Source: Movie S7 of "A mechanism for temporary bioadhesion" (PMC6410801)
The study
The authors examine how the marine flatworm Macrostomum lignano attaches to surfaces and lets go again. In seawater it can do both several times within a minute, using adhesive organs in its tail plate that contain adhesive gland cells, releasing gland cells and anchor cells. They characterise the glue and test surfaces, media and added molecules.

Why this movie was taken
It belongs to tests in which artificial seawater (ASW) was replaced by different proportions of an isoosmolar magnesium chloride solution (7.14% MgCl2 in water). Here a live worm is filmed in 80% MgCl2 in ASW; no gene knockdown is mentioned. Live movies were made with a Leica MZ16 F. Single panel: the whole animal against a dark background, with a text overlay at the top; the opening frame shows text only. No fluorescent marker is described, so the colours are not reporters. Head and tail are not labelled. No scale bar, clock or frame interval is given, and many frames are repeats.

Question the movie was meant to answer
How do the worm's attachment, release and movement look in 80% MgCl2?

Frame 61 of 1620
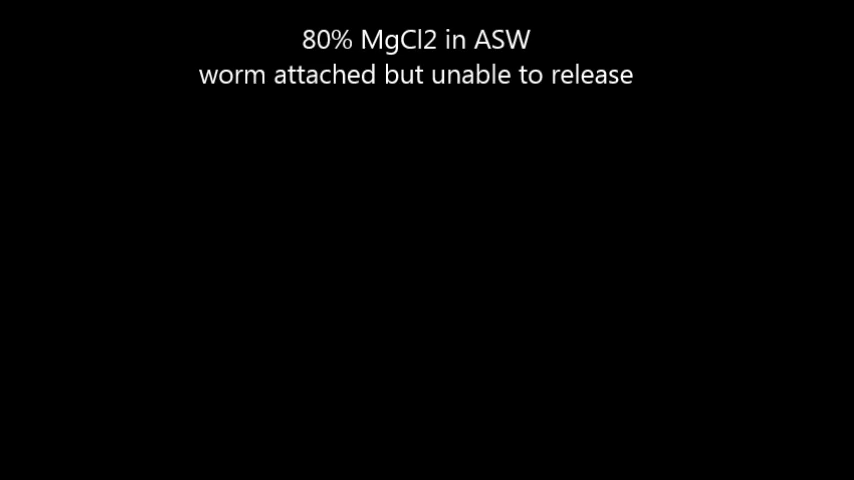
Macrostomum lignano holds on with its tail plate, where many small adhesive organs each combine three cell types. The adhesive gland cell secretes glue through the microvilli of an anchor cell, which carries the pulling load into the body, while the releasing gland cell is thought to secrete the substance that frees the worm. The authors' work points to two large glue proteins, one binding the substrate and the other linking it to the anchor cell's sugar coat; release probably breaks that second link. In seawater the worm can run this cycle several times a minute, so secretion is presumably under nervous control.

Replacing 80% of the seawater keeps osmolarity about constant but floods the worm with Mg2+ and cuts Na+, K+ and Ca2+ to roughly a fifth. In many animals high Mg2+ blocks Ca2+ entry and transmitter release, relaxing muscle. Failed release could therefore mean silenced nerves or releasing glands, weak muscles, or altered ionic chemistry at the glue; movement of the body against a fixed tail would argue against complete paralysis.

No worm is visible yet, so its state cannot be judged: the frame is a title card giving the authors' verdict, "worm attached but unable to release", which the coming frames must show.

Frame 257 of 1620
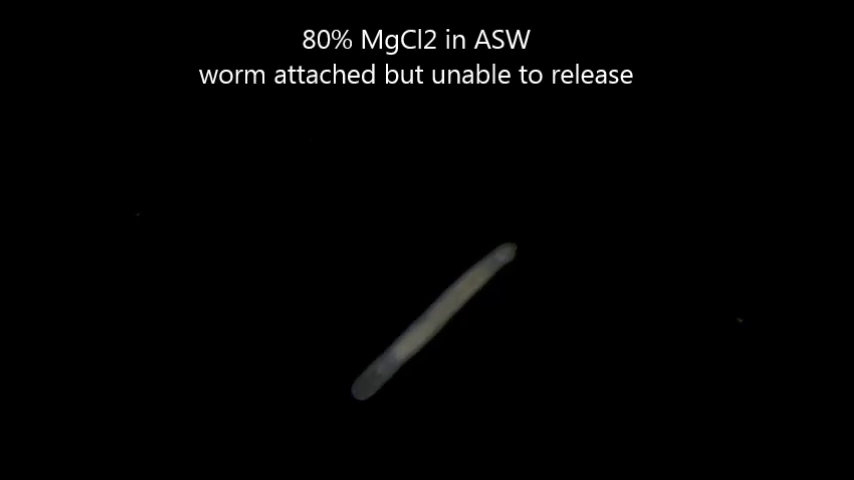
The worm is alive and able to move, but stays tethered by its tail. The narrow end holds one spot throughout while the rest of the body swings about it, so this end is probably the tail plate; the broad, translucent, freely searching end, ahead of the denser trunk that probably holds the gut, is the head. The head sweeps to one side, back, then folds sharply behind the head region before the body straightens again. Such reversals suggest that longitudinal muscles shorten on alternate flanks, so nerve and muscle are not fully silenced despite the high Mg2+.

That weakens complete paralysis as the reason for the hold, though partial weakness remains possible. The bond from substrate through glue to anchor cells evidently withstands this bending. Releasing gland secretion may be blocked, or its product may fail in this ionic mixture; the movie cannot separate these. Holding on this long also does not yet prove that the worm has tried to release.

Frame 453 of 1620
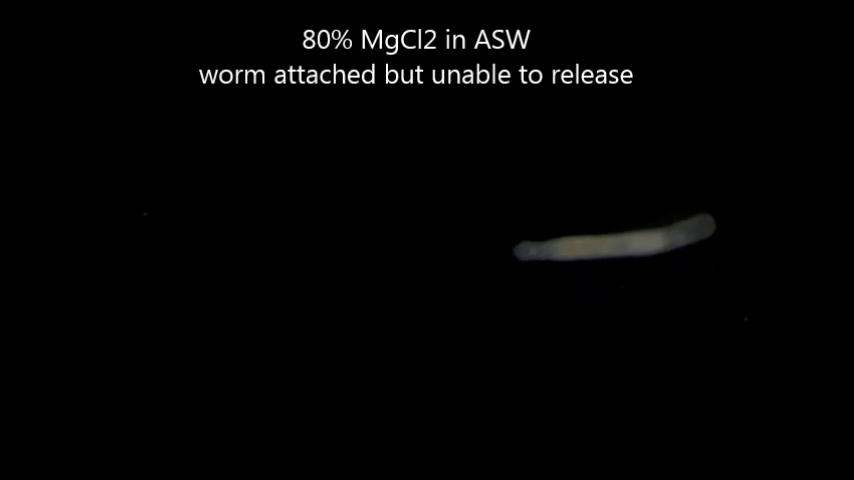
The worm keeps steering hard against an anchor that does not yield. Its body swings to the opposite side of the tail, doubles back into a tight hook, then swings out again and ends nearly straight, while the tail tip stays at its original spot. Midway, the front and rear bend in opposite directions at once, so muscles on different flanks are probably active in separate regions, which argues further against a global neuromuscular block.

The body flexes sharply just ahead of the tail plate, which works as a hinge. This turns the pull on the adhesive organs repeatedly, presumably adding some peeling load, yet the anchor cells and glue hold. The trunk also looks short and thick early on, then long and slim; this may be contraction and extension, though tilting toward the lens would foreshorten it too. Beating cilia, the usual drive for swimming, probably help pull the extended body outward. Turning away repeatedly without leaving makes failed release more plausible, but does not locate the fault.

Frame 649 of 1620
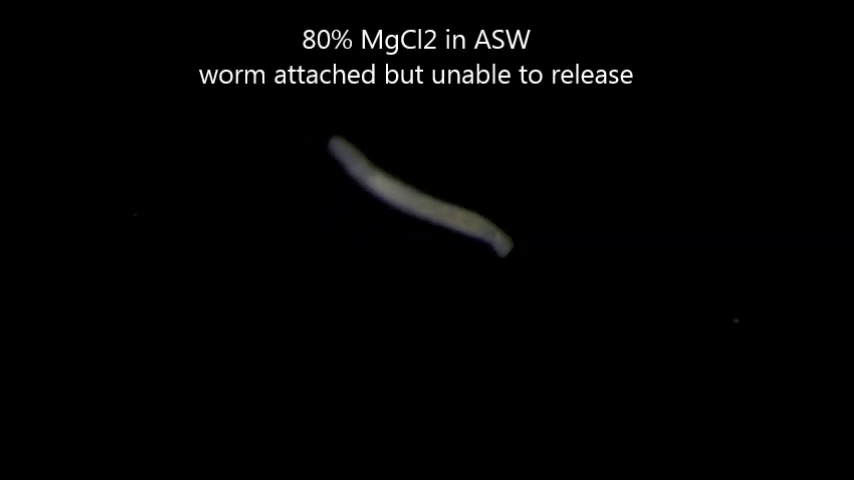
The worm swings its whole body through roughly a half turn about the tail, and the glue still holds. The rearmost edge of the tail stays almost fixed while the tail plate passes from one side of it to the other, so the bond probably lies along the plate's rear rim, where adhesive organs are known to sit. This refines my earlier hinge: the neck ahead of the plate flexes, but in a large swing the plate itself also pivots. Twisting or peeling must therefore load the organs unevenly; whether a few let go while others hold cannot be resolved.

Midway the body looks short and stout and the head blurs, which favours the worm rearing out of the focal plane, perhaps with some contraction. The trunk then slows, the head dips, and the body turns back while the squared plate keeps nearly the same angle. Steering muscles thus remain active, leaving failed release signalling, secretion or glue chemistry as candidates.

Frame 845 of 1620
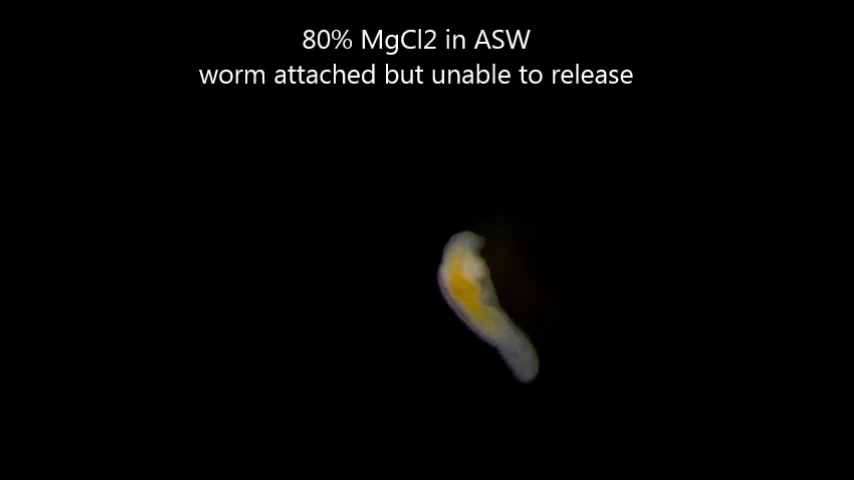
A second worm now appears to be caught in the same state, since the first fades out still attached and an animal with a strongly pigmented gut replaces it. Failed release is therefore probably not one individual's quirk, though the caption's medium must be assumed for both. The gut pigment probably comes from eaten diatoms, the usual laboratory diet, and the pale mass beside it toward the tail is possibly a developing egg or gonad; the first worm may simply have been less fed or less mature.

The new worm's small, hooked tail end stays put while the clear head region swings out to one side, then back across to the other. The body goes from short and rounded to long and slender, presumably through circular and longitudinal muscle action, with some tilt possible. Its muscles and nerves thus also still work, and its glue withstands the turning, but the defect in release remains unlocated.

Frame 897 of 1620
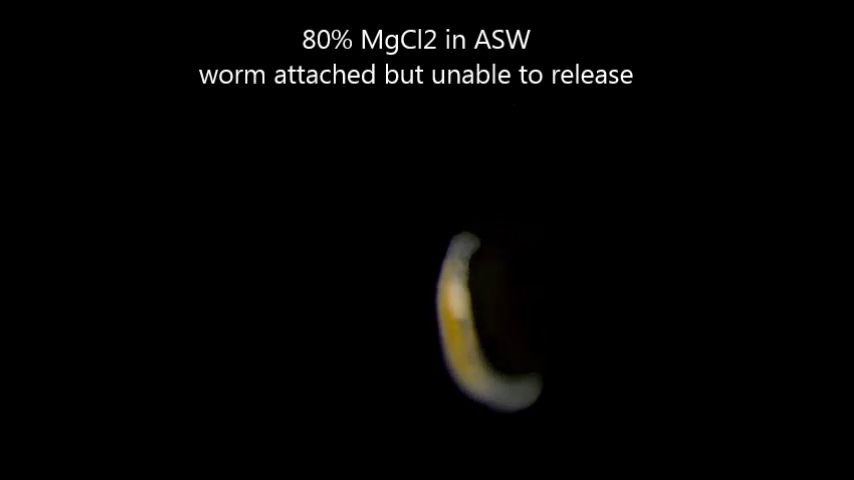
The second worm stretches away from its anchor, then resumes searching, and its tail still does not come free. The body grows longer while the trunk narrows and the pale egg or gonad mass is drawn from rounded to elongated. Tilt alone would not slim the trunk, so this favours true elongation over the foreshortening I allowed earlier. Flatworms have no fluid-filled body cavity; their tissues act as a nearly constant-volume hydrostat, so circular muscles probably squeeze the body while longitudinal ones relax.

Once extended, the head flicks to one side, straightens, then curls strongly to the other while the trunk stays nearly straight. This suggests that longitudinal muscles can still shorten locally on one flank. The tail plate keeps its hooked posture, and the narrow region ahead of it lengthens, so anchor cells and glue probably bear some pull. Coordinated movement without detachment again points away from general paralysis, but does not show whether release secretion was triggered.

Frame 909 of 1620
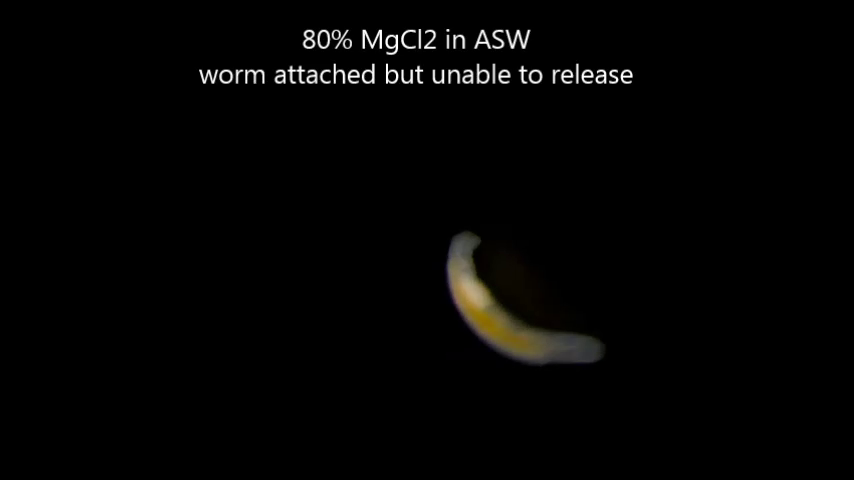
The second worm turns its curl of the head into a swing of the whole body, still pivoting on the glued tail. The head leads: it begins curled to one side, and the trunk then follows toward that same side, slowly at first and then faster. Meanwhile the head uncurls, so the bend shifts from behind the head to the trunk and the narrow region before the tail plate. This order fits muscles on the inner flank shortening progressively further back while those near the head relax. Ciliary thrust could contribute, since the head advances roughly where it points, but the cilia are not resolved.

In a free worm, such a head-led turn would probably steer it onto a new course; here the anchor turns it into an arc. The hooked tail plate neither shifts nor visibly changes posture, so the region ahead of it takes up the bending, and the swing gives no sign that release has begun.

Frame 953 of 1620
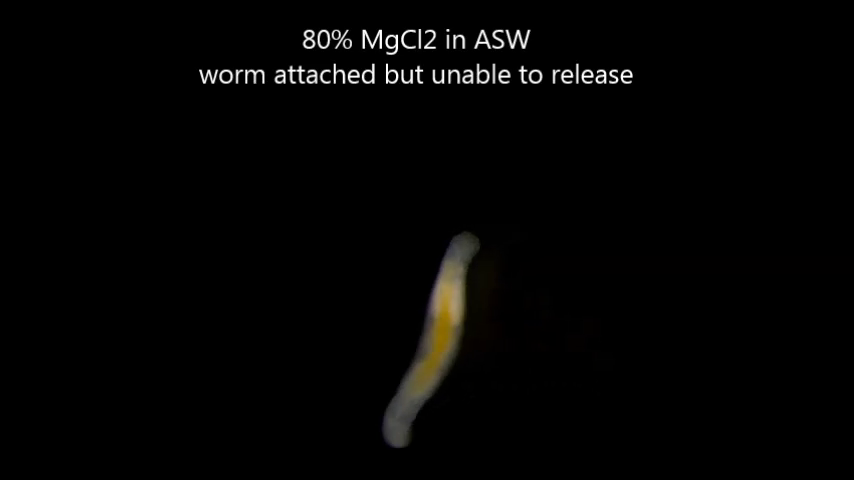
The second worm reverses its turn, and the reversal again starts in the head and spreads backward while the tail stays glued. The head bends toward the opposite flank first, then curls back sharply while the trunk still keeps its old curve near the tail, giving an S shape. The bend next moves into the front trunk and then mid-trunk as the head uncurls, and only then does the whole body swing quickly across. Seeing this order in both directions strengthens the idea that longitudinal muscles are recruited from head to tail, probably by patterned nerve activity that survives the high Mg2+. Cilia may supply some thrust, since the head again advances roughly where it points.

The tail plate, steady in the last swing, now loses some of its hook and lines up with the trunk, yet its rear rim stays put. The load on the adhesive organs has therefore probably changed direction without freeing them. At the end the head starts bending back again.

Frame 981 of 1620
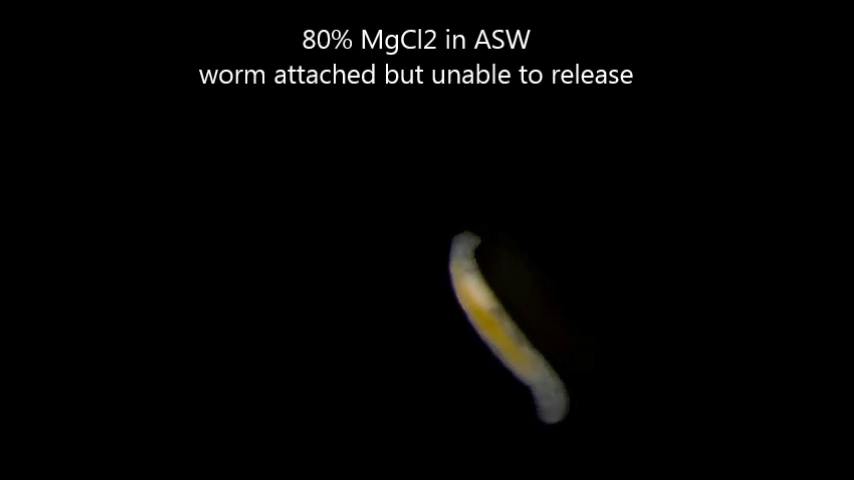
The second worm swings back across its anchor, and again the head leads. The head curls hard toward the new side while most of the trunk keeps its old line. The bend then moves into the front and middle trunk, and only after that does the whole body sweep over, fastest in mid-swing and slowing as the head uncurls. A third head-to-tail sequence, now with sides alternating, suggests that the worm's nervous system still produces orderly turning commands despite the high Mg2+.

The tail hook returns as the trunk crosses, while the plate's rear rim stays in place. This modifies my earlier reading: the hook probably reflects the angle between a glued plate and a moving trunk more than an active tail posture. The narrow region ahead of the plate flexes as a passive or active hinge, so the adhesive organs are probably pulled from a new direction, yet they hold.

By the end the head bends back toward the other flank, apparently starting another reversal, with no sign of release.

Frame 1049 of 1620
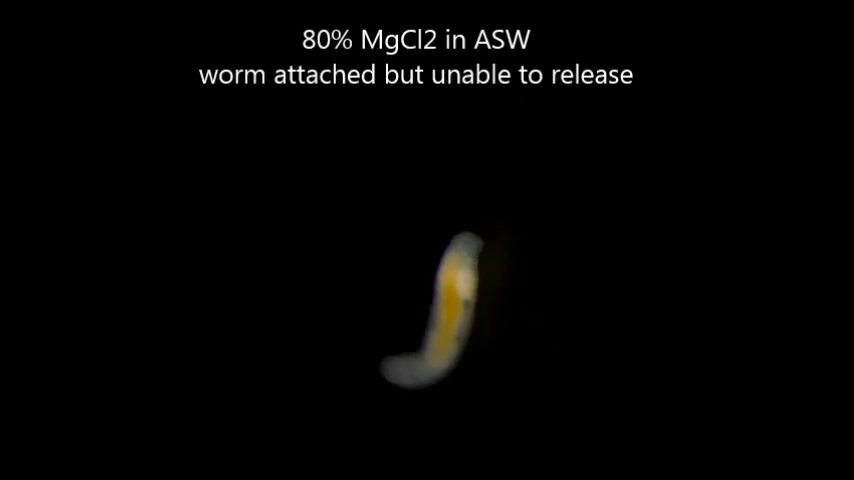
The second worm completes the reversal it had begun, but not in one sweep: it stretches out nearly straight, the head flicks back toward the old side and the trunk drifts briefly after it. The head then curls hard toward the new side, and the trunk swings across with a nearly right-angled bend behind the head. Head-first steering holds even in this short hesitation, so turning commands can probably be changed partway.

During the final curl the trunk shortens and thickens, and the pale egg or gonad mass becomes rounder. This is the reverse of the earlier elongation; because the trunk widens as it shortens, longitudinal muscles on both flanks are probably contracting, though the blurred head suggests it is also lifting out of focus. Such shortening could pull on the glued tail, but might only stiffen the turn. The plate's rear rim does not move, so active contraction persists without visible release.

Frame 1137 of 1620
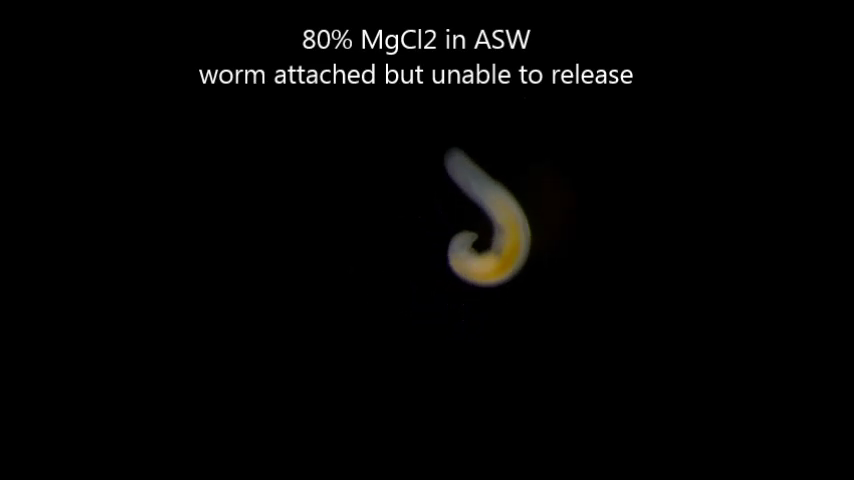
The second worm now turns so far that it loops around its own anchor, yet the tail's rear rim stays glued. It first deepens its curl into a U, then swings to that side while looking short and stout with a blurred head, probably rearing out of focus and perhaps contracting as well. When it comes back into view, it has crossed over and the head is bent toward the opposite flank.

The head then comes round beside the tail, closing the body almost into a ring, and extends past it as a long, slim front. The bend has meanwhile passed into the mid and rear trunk, again fitting head-to-tail muscle recruitment on one flank followed by local elongation. The plate's rim turns only slightly, so the flexible region ahead of it absorbs most of the turn. The adhesive organs are probably now pulled back across the plate, a new peeling direction, but any release secretion still produces no visible detachment.

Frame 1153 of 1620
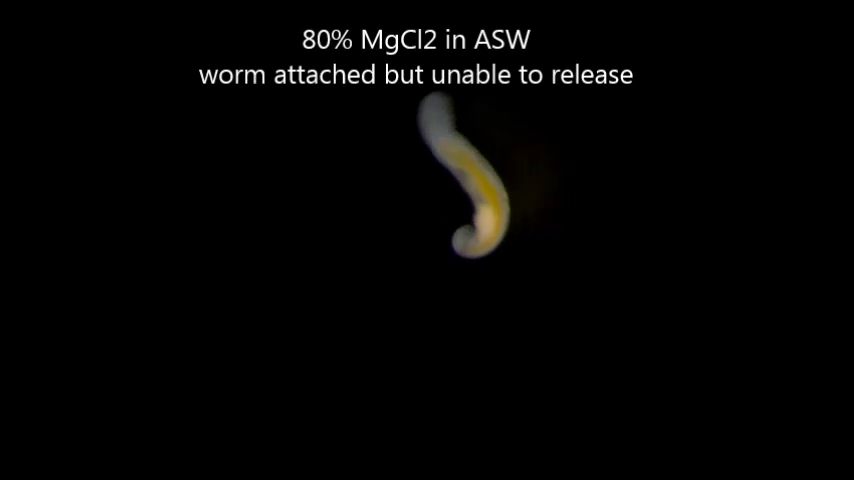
The second worm draws its loop tight against the anchor, and its tail still does not come away. The front moves away while the bend passes backward: the pale egg or gonad mass, at first in the curve, ends up in the straighter trunk, leaving a small, tight curl at the tail plate. Body length changes little overall, so most of this advance is probably slack being taken up rather than elongation. Ciliary thrust could pull the trunk forward, with the rear folding passively around the anchor; continuing contraction of the inner flank could also tighten the curl, and the movie cannot separate them.

The tail tip becomes tucked inside the curl against the trunk and can no longer be followed, while the curl's outline creeps slightly toward the advancing trunk. The trunk now pulls almost straight back over the plate, so a peeling load on the adhesive organs is likely, but whether all of them still hold cannot be seen. The head first steers further toward the inside of the loop, then bends the other way, making an S while the rear keeps its curve. Steering thus continues under this load, with no release of the whole animal.

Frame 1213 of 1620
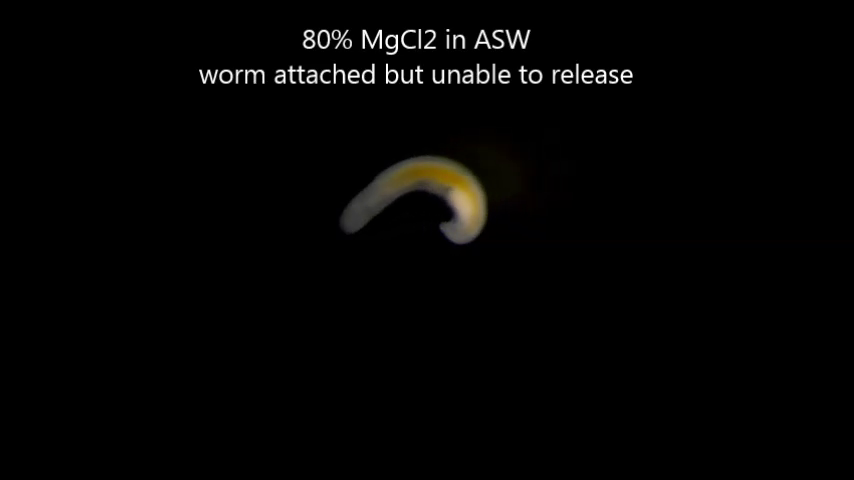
The second worm loops around its anchor again, and this time the tail plate itself swings round without the worm getting away. The trunk shortens and thickens as the head tips out of focus, so foreshortening may exaggerate what is probably contraction. The head then curls strongly toward its tail, and the body closes almost into a ring, nearly pausing there before the front slides out past the plate, long and slim again.

This second loop, on the same flank as the last, shows that turns need not alternate sides. Repeated contraction and extension make exhausted muscle an unlikely reason for staying attached.

The tail tip, tucked inside the curl when the loop begins, reappears on the opposite side of the tail, roughly a sixth of a body length from where it was last clearly seen, and points the other way. The change itself is hidden by the foreshortened trunk, and no fixed mark rules out a slight movement of the dish. A small glued patch within the plate could act as a pivot; only a few of the adhesive organs are reported to be used in one attachment (PMC4016567). Alternatively, some organs may have let go or re-attached. The worm stays tethered, but an unchanged bond across the whole rim is no longer supported.

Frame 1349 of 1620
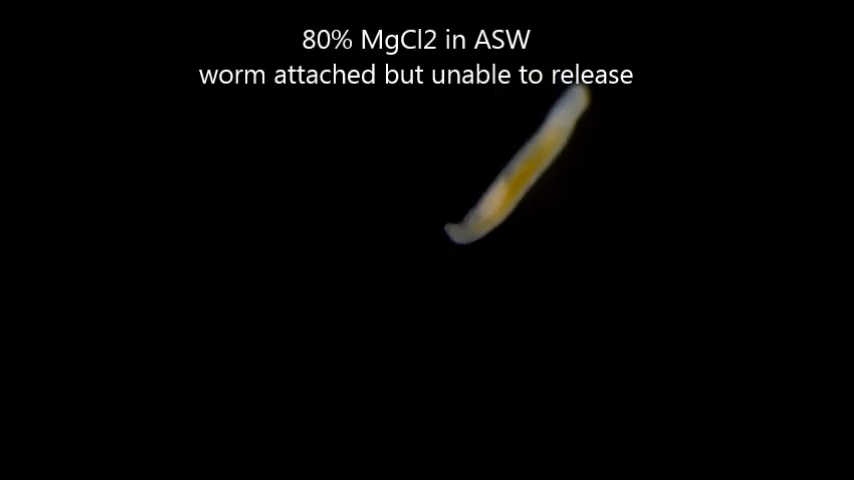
The second worm unwinds from its loop and swings away on the opposite course, still held by the tail. Its head first steers a little further inward, then lifts outward. The front trunk straightens before the curve near the tail opens, so inner-flank longitudinal muscles probably relax from front to back, perhaps with outer-flank contraction or ciliary thrust helping. The nearly straight worm later looks shorter, with a blurred head, so lifting and contraction again cannot be separated. A sharp head bend toward the new side precedes the next swing, but the trunk follows only partway and the head straightens to meet it.

The tail tip moves only a few hundredths of a body length while the trunk swings through more than 80 degrees. A tight fold at the plate opens to a hook that is still about 60 degrees, so the flexible region ahead of the plate takes most of this swing. Pull on the adhesive organs has probably turned from back over the plate to obliquely across it; whether that loads the glue more in shear or in peeling cannot be seen. The tail holds throughout, and detachment remains absent despite renewed steering.

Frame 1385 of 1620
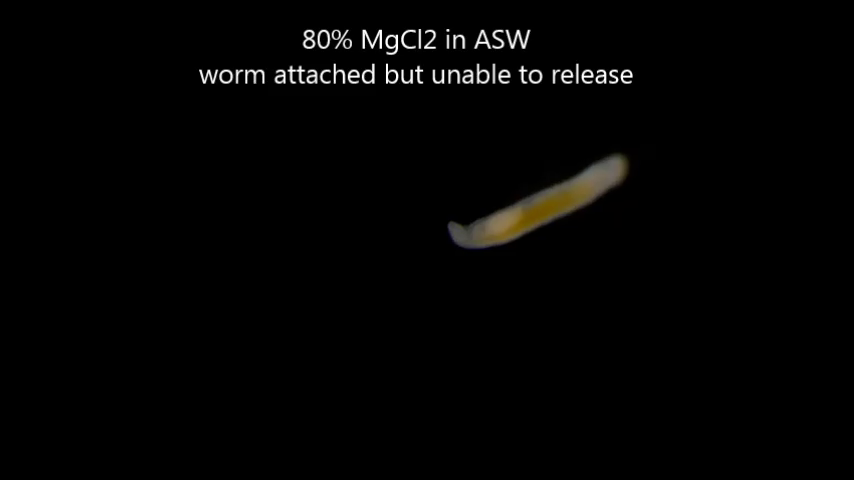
The second worm keeps turning toward the new side, but this time its head and trunk briefly disagree, and the tail stays glued. The head first flicks back toward the old flank while the trunk goes on drifting the other way. Inertia is probably slight at this size, so the drift more likely reflects an earlier bend still passing backward through the trunk muscles. Ciliary thrust along the head's direction would not easily explain it.

The head then straightens, narrows, and bends sharply toward the new side with a blunted tip, probably by local contraction of inner-flank longitudinal muscles, before straightening again. The trunk meanwhile turns by about 25 degrees at a nearly even pace, neither speeding up clearly with the bend nor stopping as the head straightens. Head-led steering is therefore not a strict rule.

The plate tilts by about 20 degrees with the trunk around its nearly fixed tip, and the hook between them hardly changes. The region ahead of the plate thus absorbs little of this turn, unlike in the large swing just before: plate and trunk move almost as one piece. The adhesive organs near the tip probably take some twisting load, with no visible release.

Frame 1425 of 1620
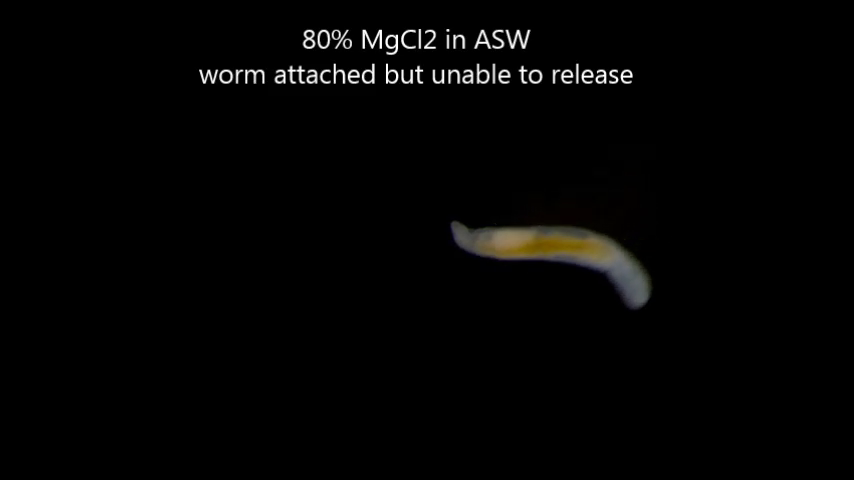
The second worm makes short side-to-side head probes, then commits to its turn, and the tail stays glued. The head bends inward, blunts, springs back narrow and almost straight, then bends again before easing. During these probes the trunk turns slowly, so brief head movements seem to carry little of a turning command. Such probing may be sensory search, since the brain and many sensory cells lie in the head.

The head then lengthens, comes into sharper focus and takes up a sustained bend. The curve reaches the front trunk as well, and the rear trunk now turns nearly twice as fast. This again fits inner-flank muscles being recruited backward from the head, with ciliary thrust along the new heading as a possible helper.

The tail plate turns by about 10 degrees while the trunk turns by more than 20, so its hook opens somewhat. In this part of the swing the hinge takes more of the rotation than the plate does, unlike the almost rigid turn just before. The tip holds, with no visible release.

